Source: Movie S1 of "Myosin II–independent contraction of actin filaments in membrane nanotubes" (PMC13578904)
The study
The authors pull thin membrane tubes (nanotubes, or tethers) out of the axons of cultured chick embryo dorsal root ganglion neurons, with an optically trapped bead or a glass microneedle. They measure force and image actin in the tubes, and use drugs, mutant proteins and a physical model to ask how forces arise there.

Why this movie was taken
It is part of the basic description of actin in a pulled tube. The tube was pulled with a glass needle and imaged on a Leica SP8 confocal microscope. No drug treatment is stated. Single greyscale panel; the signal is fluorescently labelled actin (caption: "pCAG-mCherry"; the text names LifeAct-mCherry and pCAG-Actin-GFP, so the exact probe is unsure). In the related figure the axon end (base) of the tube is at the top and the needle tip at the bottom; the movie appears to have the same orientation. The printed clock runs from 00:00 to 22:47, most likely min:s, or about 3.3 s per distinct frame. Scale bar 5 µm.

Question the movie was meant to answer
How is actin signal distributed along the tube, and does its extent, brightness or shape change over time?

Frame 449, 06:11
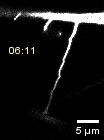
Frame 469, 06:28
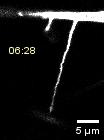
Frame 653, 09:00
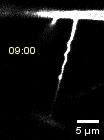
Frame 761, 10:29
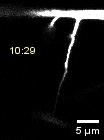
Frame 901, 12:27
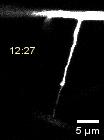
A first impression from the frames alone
Successive retreats slow, pause or fade at about the same place in the tube. From the tracked positions, the first retreat's spot fades near 14 µm (06:00). The second pauses near 14 µm (08:02), and the fast packet slows at 14-15 µm (09:44). The third holds at 15 µm (12:22-12:58), the fourth stops near 14.5-15 µm (16:55-17:08), and the fifth pauses near 15 µm (about 18:57). Randomly intermittent grip should scatter the pauses. A repeated site suggests a persistent feature, such as a step in tube radius, the distal limit of a dense older core, a septin or crosslinker patch, or a membrane-cortex attachment. Pauses also occur near 19-20 µm and 10 µm, positions were read by eye, and five events are few, so this is a pattern to test.

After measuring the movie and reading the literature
No fixed stopping site for retracting actin shown
Clumps of actin sliding back along one pulled membrane tube do stall, but only two of the five that crossed the region about 14 to 16 µm from the axon stalled there, and stalls also happened elsewhere, so a fixed stopping site is not established.

The test the claim most needs, clustering of stalls by position, came out against it. Of five main actin packets crossing 13.5-16 µm from the axon, two stalled there, against 4 of 16 crossings of other equal zones (p = 0.45). The tests that would show a cause, a membrane marker, force, or tubes of different length, cannot be run here.

When actin retreats inside this pulled tube it gathers into bright spots that slide toward the axon. I rebuilt the movie as a kymograph measured from the moving axon edge and tracked the spots from hand-set waypoints.

Two stalls are real and long. The second retreat parks at 14.35 µm for about a minute, the third at 15.5 µm for about 40 s. They hold in base, needle and fractional references, so drift did not create them. They are 1.2 µm apart, more than the scatter within each. The other events are weaker than described: the first spot fades near 16.5 µm; the fast packet slows as it runs into the parked spot; the fourth slows for only 13 s; the fifth passes at 3.4 µm/min and pauses at 17.5 µm. Stalls also occur near 20, 17.5, 13, 11, 10, 7 and 4 µm.

Some results lean the other way. The pooled dwell peak lies at 14.5-15 µm. Shuffled steps give an equal peak in 12-28% of cases, but p falls to 0.022 when the third retreat is left out. The test finds a planted 30 s pause in 20 of 25 runs but a 15 s pause in only 8. A weak preference is therefore not excluded.

I favour stalling at different places in different retreats, on top of slowing toward the base. The cause is untested. The second stall ends close to when a thin packet leaves the needle, crosses the tube and merges, which suggests a distal strand held the spot; yet distal signal does not predict speed. Meeting the edge of dense proximal actin is the main rival: an edge stood at 14-15.5 µm for minutes, but intensity ahead predicts speed only weakly.

The authors' SI Fig. S5a is evidently this tube and displays both stalls. Their text reports slowing toward the base, event-to-event variation and peaks anywhere along the tube; no passage I read mentions a common stopping site. Fig. 3 could not be opened as an image. Movies S2 and S3 cannot test the claim. What survives is already plotted; what would be new is not established.

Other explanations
1. Meeting the distal edge of the dense proximal actin, about 20%. For: an edge sat at 14-15.5 µm for minutes before the second retreat; before the third the profile was 323-297 at 15-16 µm; median speed falls with position toward the base (rho 0.29). Against: speed is only weakly related to intensity just ahead (rho -0.19, p = 0.06; time points not independent), and the third retreat later crossed 13.5-11 µm at 7.5 µm/min. Cause untested.
2. A fixed feature of the tube (radius step, septin or crosslinker patch, membrane attachment), about 10%. For: pooled dwell peak at 14.5-15 µm; tracks C, E and F are slower at 13.5-16 µm than just outside (1.4, 2.4, 3.5 against 7.5, 5.0, 7.5 µm/min). Against: 2 of 5 stalls, p = 0.45, and the 1.2 µm offset. The faint profile of the emptied tube gives no step common to three windows: 845-880 s is flat (72, 72, 61 at 14, 15, 16 µm), but 590-625 s and 905-940 s fall smoothly through this region (220 to 76, 139 to 63), from the edge of nearby actin or not. No membrane marker, so not excluded.
3. Artefact of drift, projection or saturation, about 5%. For: the tube swings sideways by over 20 px; the proximal region is saturated; waypoints were set by eye. Against: both stalls survive base, needle and fractional references and are visible in the authors' own kymograph.

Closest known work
Nearest: PMC13578904 (source, opened). Same tube and kymograph; reports retraction, slowing toward the base and a load-fail model; no stopping site analysed. Left as new: only the numerical check, which does not establish a site. PMC8960877 (opened at passages): pulled tethers that fill with actin, an attached bead carried back at 150 ± 131 nm/s, membrane-shaft friction and buckling; no repeated pause site in the passages read. PMC9068697 (opened at passages): growth-cone filopodia with a transition from a cofilin-rich base to a fascin-rich tip, where bending occurs; a possible basis for a boundary, but no stalling spots. PMC10487789 (abstract only): theoretical relay stations along nanotubes.

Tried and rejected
Buckling as a timing cue for stalls: rms lateral deviation showed no visible match. Distal signal as a predictor of speed: no correlation. Intensity ahead of the packet: weak. Packet brightness: brighter is slower (rho -0.35), but points within tracks are not independent and brightness rises toward the base. Radius step from the emptied tube: no step common to three windows; the signal is faint and not background-corrected. Zone-by-zone stall count: no enrichment, p = 0.45-0.51. Literature searches for a repeated stall site: none found.

